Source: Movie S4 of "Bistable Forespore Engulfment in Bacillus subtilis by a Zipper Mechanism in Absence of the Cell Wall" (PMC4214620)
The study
The authors combine image analysis, simulations of a fluctuating membrane and time-lapse microscopy to study engulfment in sporulating Bacillus subtilis whose cell wall is removed by enzyme. In sporulation, a cell divides asymmetrically into a large mother cell and a small forespore, and the mother-cell membrane then moves around the forespore.

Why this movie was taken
It tests the effect of medium osmolarity. Strain PY79 was sampled 2 h 45 min after sporulation was induced by resuspension, then placed in SMM buffer (maleic acid, MgCl2) without the 0.5 M sucrose used in the companion movie. Lysozyme (1 mg/ml), which degrades the cell wall, was added just before imaging. Red is FM 4-64, which stains membranes exposed to the medium; where membranes lie against each other the signal can be brighter. Single panel, medial focal plane, deconvolved, room temperature, one picture every 45 s for 1 h. No clock or scale bar is visible in the frames supplied.

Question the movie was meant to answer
When the wall is removed in medium without sucrose, what happens over time to the shape and size of the mother cell and forespore, and to the membrane around the forespore?

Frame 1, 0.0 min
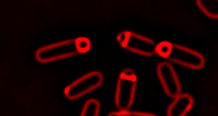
These are sporulating *Bacillus subtilis* cells, in which an off-centre septum separates a small forespore from a large mother cell. The mother-cell membrane normally then moves around the forespore and encloses it inside the mother cell's cytoplasm. Known drivers are the peptidoglycan-remodelling SpoIID/M/P proteins and the SpoIIQ–SpoIIIAH "zipper", which links the two membranes across the gap between them. The surrounding wall bears turgor and holds the rod shape. Lysozyme will remove that support, and without sucrose little outside osmolyte opposes water entry, so the experiment probes how osmotic swelling and membrane adhesion together reshape the two compartments.

At this point the wall still appears to bear the load, because the mother cells are straight-sided rods. The sporangia span several stages. Two forespores have strong FM 4-64 signal all the way round, so mother-cell membrane probably surrounds them almost completely. FM 4-64 does not cross membranes and marks the engulfing and forespore membranes poorly once these are sealed inside (PMC8274934), so both were probably still open to the medium when the dye was added, although one medial plane shows no gap. Two others have a bright double-membrane septum but a fainter cap over much of the pole, consistent with early engulfment, though one also has an unexplained bright spot at its tip. Several neighbours show no clear septum and can report how undivided cells respond to wall loss.

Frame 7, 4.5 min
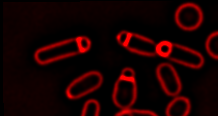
Lysozyme is now weakening the wall, and the cells respond at different rates. The sporangium with the flat septum loses its rod shape first: its mother cell widens into a barrel while its forespore bulges outward as a small sphere beyond a slightly narrower septum. Turgor is probably stretching wall that can no longer hold a cylinder. Several undivided neighbours also broaden, and fully round cells, probably protoplasts, have drifted into view.

Around the left-hand forespore, engulfment reverses. From about 2 min its strong FM 4-64 signal withdraws from the outer pole toward the septum, leaving a fainter cap, so the mother-cell membrane has probably retracted. Its mother cell is still a rod, so retraction can precede obvious rounding; tilting of the cell is a less likely explanation. Such an easy withdrawal fits a forespore that was nearly covered but not sealed in, as its dye staining suggested. The other fully ringed forespore keeps its double membrane, consistent with a smaller remaining opening, stronger adhesion, or simply slower wall loss.

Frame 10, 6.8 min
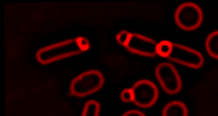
The flat-septum mother cell now completes its loss of rod shape, passing from barrel through pear to a near-sphere, presumably because its wall no longer resists turgor and membrane tension. Its shortening does not fully offset its widening: treated as a body of revolution, it gains roughly a third or more in volume over its starting rod while its membrane area stays about the same. Water therefore probably enters as it rounds, up to the volume its existing membrane can enclose, though one plane estimates volume only roughly. The forespore stays a separate small sphere, attached through a bright double-membrane septum that narrows and curves slightly around it. No membrane advance over the forespore is clear. Between 6.0 and 6.8 min the pair swings sideways, probably released from wall remnants or a neighbour.

One undivided cell pulls back from its pole and shortens, leaving faint FM 4-64-stained material, and another rounds up.

In the left-hand sporangium, the forespore interior shrinks while strong signal spreads along one flank toward the pole. The cup of mother-cell membrane may be swinging or re-advancing unevenly, or the forespore may be shrinking or tilting. The fully ringed forespore and its rod-shaped mother cell remain stable.

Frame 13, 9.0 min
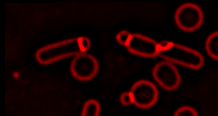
The fully ringed forespore now loses much of its double-membrane cover, abruptly. Its strong FM 4-64 ring is intact at 7.5 min, but by 8.2 min it is a cup with a fainter cap over the exposed flank, and by 9.0 min a shallow curved band. The mother-cell membrane has probably pulled back under tension as wall loss weakened whatever held it. The strong dye staining favours a ring that was still open, probably through a gap outside this plane that now widened; rupture of a sealed ring is less likely. Its earlier stability was only a delay. The forespore interior also flattens, suggesting volume loss or tilting out of focus. Its mother cell remains a rod.

The left-hand forespore again shows strong signal mainly at its septum and a faint cap, so the spread at 6.8 min was not lasting re-engulfment; tilting may contribute.

One undivided cell snaps from an oval to a sphere between 7.5 and 8.2 min. Already-round cells change diameter by only about 1%, so the large shape change is the rounding itself; a slow swelling would not show over so short a time.

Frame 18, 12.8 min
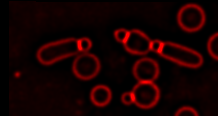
Both engulfing sporangia now lose the remaining curvature of their double membrane, so the mother-cell membrane has probably retracted almost to the original septum. In the formerly ringed forespore, the strong FM 4-64 cup swings from the flank to a band across the mother-cell end between 9.0 and 12.0 min, then shortens and flattens by 12.8 min. Its interior reopens into a small round compartment, so the flattening I read as possible volume loss was probably deformation or tilt. The bright patch on its outer side is where it abuts the neighbouring mother cell, and need not be engulfing membrane. Its own mother cell is still a rod but now measures longer from septum to pole than before the ring opened, so mother-cell cytoplasm probably fills the space the engulfed forespore held. The left-hand forespore likewise rounds out beyond a straighter septum while its mother cell widens.

The middle mother cell slowly broadens, then bulges between 12.0 and 12.8 min with both ends still narrow, probably as its side wall yields first. Its septum stays flat.

The oval undivided cell becomes a sphere by 9.8 min and rests against the rounded sporangium, where their paired membranes look brighter. A smaller undivided cell snaps from a rod to a small sphere between 12.0 and 12.8 min. Established spheres, and the rounded sporangium with its forespore, barely change size.

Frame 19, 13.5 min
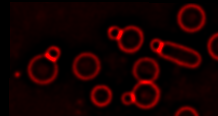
Two sporangia lose their rod shape within this one 45 s interval, as if their weakened walls gave way suddenly. The left-hand mother cell goes from a widened rod to a sphere, carrying its forespore round with it, and the middle mother cell goes from bulge to sphere. Wall digestion is gradual, so probably a last load-bearing region failed and turgor and membrane tension did the rest. The left sphere looks bigger than its rod would give at constant volume, so water probably entered too, though one plane estimates volume poorly.

Both forespores stay small and attached through a bright double-membrane septum, with only faint caps, so rounding brings no engulfment. The middle forespore also becomes rounder beyond a slightly narrower septum.

As it rounds, the middle mother cell separates from the formerly ringed forespore, whose outer bright patch disappears. That supports the patch being cell-to-cell contact rather than engulfing membrane. This forespore's own mother cell remains a rod, and established spheres hold their size.

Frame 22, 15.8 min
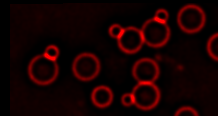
The last rod-shaped mother cell now loses its shape, so no visible sporangium is still held as a rod by its wall. It barely changes until 14.2 min, is a slightly oval protoplast by 15.0 min, and is a sphere by 15.8 min, again suggesting that a final load-bearing region failed. The cell also swings its forespore round and shifts clear of its old site, where faint FM 4-64-stained remnants appear. It probably slipped out of a weakened wall shell and shed some membrane. The sphere looks larger than the rod predicts, by perhaps 40% in volume, again suggesting water entry, with the same single-plane caveat.

Its forespore, once fully ringed, stays small and attached through a bright, nearly flat double-membrane septum, so rounding does not restore the lost engulfment. The mother cell now abuts the middle one, where their adjacent membranes look brighter; this is contact, with no sign of fusion. Established spheres widen by only 1–3%, much of it in one step that small forespores share and that a focus shift could give. Fast swelling thus accompanies the rounding step, but slow swelling afterwards cannot be excluded.

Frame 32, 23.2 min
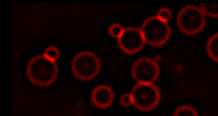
With no wall left to hold a shape, the sporangia keep one arrangement, a nearly spherical mother cell carrying a small round forespore on a shared double membrane, but they are still swelling slowly. Every mother cell and undivided protoplast widens by about 1.5–2.5% over these 7 min, roughly 5–8% in volume. The distance between the centres of touching cells also grows, which a blurred outline alone would not produce, so slow water entry is likely. It does not run on to lysis in visible cells despite the missing sucrose.

The contacts adjust a little too. The bright septal bands of the formerly ringed, middle and originally flat-septum sporangia shorten by about a tenth, as tension at their rims might cause; tilt or saturated signal could contribute. The formerly ringed forespore also pivots slightly before 17.2 min, then steadies. No forespore detaches or is re-engulfed.

Remnants of its mother cell stay where it left them, fading and reappearing as focus shifts, consistent with a shed shell. An incoming cell touches one protoplast by 21.0 min without visible fusion.

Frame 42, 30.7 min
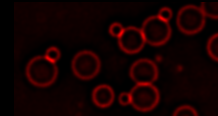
The wall-less cells keep taking up a little water. Every mother cell and undivided protoplast widens by a further 1–2% since 23.2 min, the left-hand mother cell and the protoplast on the originally flat-septum sporangium among the most. All of them drift the same way without a sudden step, while the small forespores widen by about 1% at most, which fits slow osmotic swelling better than a common change of focus or scale. A 2% wider sphere holds about 6% more volume, yet no visible cell lyses.

The undivided protoplast resting on the rounded, originally flat-septum sporangium keeps a shared bright interface of nearly the same length, though the protoplast becomes very slightly wider along it than across it. Adhesion probably holds this contact, without clear further spreading. Both cells keep separate outlines, so there is no evidence of fusion.

Forespores remain small, round and attached through bright double-membrane septa. The left-hand one and that of the contacting sporangium pivot slightly, but no mother-cell membrane re-advances and neither forespore detaches. The general dimming of FM 4-64 is probably bleaching rather than membrane loss.

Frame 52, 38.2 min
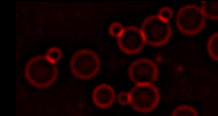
The wall-less cells swell on together, slowly. Mother cells and undivided protoplasts each look about 1–2% wider than at 30.7 min, with no cell standing out, whereas three of the four forespores again change too little to measure. The steady, shared pace supports continued slow water entry through many independent membranes rather than a fault in one cell. No visible cell lyses.

The left-hand forespore gradually pivots on its mother cell and sits slightly further out, with its bright double-membrane septum turning with it. The forespore of the originally flat-septum sporangium also shifts outward a little. Rising mother-cell membrane tension could be pulling slightly at the edges of these contacts, although thermal rocking or tilt would look similar. Both septa persist, so whatever holds the membranes together, probably adhesion or residual septal material, still resists detachment.

The other two forespores stay almost fixed. No mother-cell membrane re-advances, and touching protoplasts keep separate outlines, so neither engulfment nor fusion follows wall loss here.

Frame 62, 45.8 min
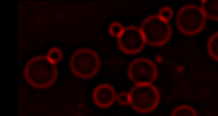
The wall-less cells continue to swell at much the same pace: mother cells and undivided protoplasts look another 1.5–2% wider than at 38.2 min, and no visible cell lyses. In the left-hand sporangium, the forespore sits only marginally further out. Its double-membrane septum persists with little change in length, and it dims no faster than the rest of the membrane, so bleaching accounts for its fading. Mother-cell tension may still be slowly narrowing the adhesion zone, but this interval alone does not show it, and the forespore does not detach.

The small undivided protoplast and the forespore of the originally flat-septum sporangium draw closer until their blurred outlines almost touch. Swelling of the protoplast and of the mother cell that carries the forespore could bring them together, with passive drift adding to it. No bright shared interface forms, so firm adhesion is not evident.

The two upper forespores stay fixed on their septa, and no mother-cell membrane re-advances.

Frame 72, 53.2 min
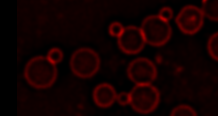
One wall-less protoplast, with no visible forespore, abruptly loses its tension, most likely because its membrane ruptured. It is still a nearly smooth sphere at 49.5 min. By 50.2 min it is visibly smaller and misshapen, with a membrane bead on one side, and by 51.0 min it has a pointed side facing the neighbouring sporangium, an FM 4-64 patch inside and a diameter about 9% below its maximum. A taut, pressurised sphere should not hold a corner, so contents probably leaked out, letting the membrane slacken. FM 4-64 signal through its interior nearly doubles by 53.2 min while a neighbour's stays constant, as expected if dye now reaches inside or membrane folds in. The cell does not recover its sphere. It had swollen by about 7% in diameter since 15.8 min, at the same pace as its neighbours, so slow swelling could have brought its membrane to the breaking point; local damage or strain at its contact with the cell at the frame edge is also possible. This probably ends the absence of visible lysis noted so far.

The sporangia barely change, and their mother cells now widen by less than 1%. Their forespores stay attached through double-membrane septa, with no re-engulfment, so the failure is confined to one cell.

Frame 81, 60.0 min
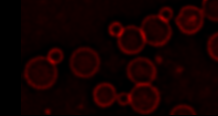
The wall-less sporangia end the hour close to mechanical balance: a spherical mother cell carries a small round forespore on a persisting double-membrane septum. Swelling has slowed, with mother cells and protoplasts about 1% wider at most over these 7 min, so inside and outside osmolarity may be coming closer. The left-hand forespore's outward drift has nearly stopped, so tension is not visibly peeling it off. The interface between protoplast and sporangium also holds, while the small protoplast and the neighbouring forespore stay close without forming a bright shared band.

The angular protoplast keeps its corner, inner FM 4-64 patch and reduced size, and its interior stays about twice as bright as before the change, while it no longer widens measurably. This fits lost tension and dye entry, so rupture remains the best reading, although infolded membrane could also brighten the interior.

Overall, engulfing membranes retracted as the wall failed and never re-advanced. In the companion movie with sucrose, some forespores also lose cover, but at least two partly covered ones become fully ringed and stay so; in other work the SpoIIQ–SpoIIIAH zipper mediates such wall-free engulfment (PMC5158138). Here, osmotically raised membrane tension probably outweighed that adhesion without detaching the forespores.

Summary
A sporulating *B. subtilis* cell balances forces. Its wall bears turgor and holds the rod, while proteins and adhesion advance the mother-cell membrane around the forespore. Lysozyme removed the wall's support. At 0.0 min all four sporangia were rods, two with forespores strongly ringed by FM 4-64. The flat-septum mother cell was nearly round by 6.8 min. In the two engulfing sporangia, the double membrane withdrew while the mother cells were still elongated: unevenly on the left from about 2 min, and abruptly in the other between 7.5 and 9.0 min, reaching almost to the septum by 12.8 min. The remaining mother cells became spheres at 13.5–15.8 min. Forespores then stayed attached through double-membrane septa. Between 15.8 and 60.0 min every mother cell and intact protoplast measured widened steadily by about 7–11%, more slowly in the last 15 min. One protoplast lost its sphere between 49.5 and 51.0 min, shrank by about 9% in diameter, filled with dye signal and probably ruptured.

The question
The shape and membrane changes are answered clearly for four sporangia. Mother cells become spheres, forespores become small attached spheres, and engulfing membrane retracts without re-advancing (0.0, 9.0, 15.8 and 60.0 min). Size is answered in part. Rounding appears to add volume, by roughly a third or more over the starting rods, and in its final step membrane area changes little, so water enters up to what the membrane can enclose; slow swelling follows (15.8, 38.2, 60.0 min). Volumes are estimated from one plane. Three forespores widen by only about 2–3%, close to the measuring limit, the left-hand one by about 8%. In the companion movie with sucrose, some forespores lose cover but at least two become fully ringed and stay so, and spheres widen by about 1–5% from 30.7 to 60.0 min, against 4–6% here. Osmotically raised mother-cell tension explains the missing re-engulfment well, but tension was not measured, the swelling ranges overlap, and one field of each condition cannot prove it.

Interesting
First, spheres widening by 7–11% after rounding need about 15–23% more membrane area, beyond the few per cent a bilayer usually stretches. Folds or internal membrane may supply it. Defocus is unlikely to be the main cause, because distances between touching cells' centres grow and most forespores hardly widen. Confidence is moderate. Three-dimensional imaging with a tension probe and blocked lipid synthesis would test this.

Second, a complete-looking ring opened before its mother cell rounded. Strong FM 4-64 staining suggests it was still unsealed, because this dye marks membranes poorly once fission has closed them in (PMC8274934); rupture of a sealed ring is less likely unless dye was trapped inside. Retraction is fairly certain, its cause is not. Adding an impermeable dye just before lysozyme, and mutants lacking SpoIIQ or the fission protein FisB, could separate these.

Third, the left-hand septal band shortened by about a quarter between 15.8 and 60.0 min while its forespore moved outward, yet it never detached. Bleaching alone does not explain this, because the band stayed as bright relative to the mother-cell membrane. Tension may slowly peel an adhesive zone held by zipper proteins or residual septal peptidoglycan. Confidence is low to moderate: tilt remains possible, and the other three bands shorten less. Labelled SpoIIQ and peptidoglycan, with osmotic steps, would test it.

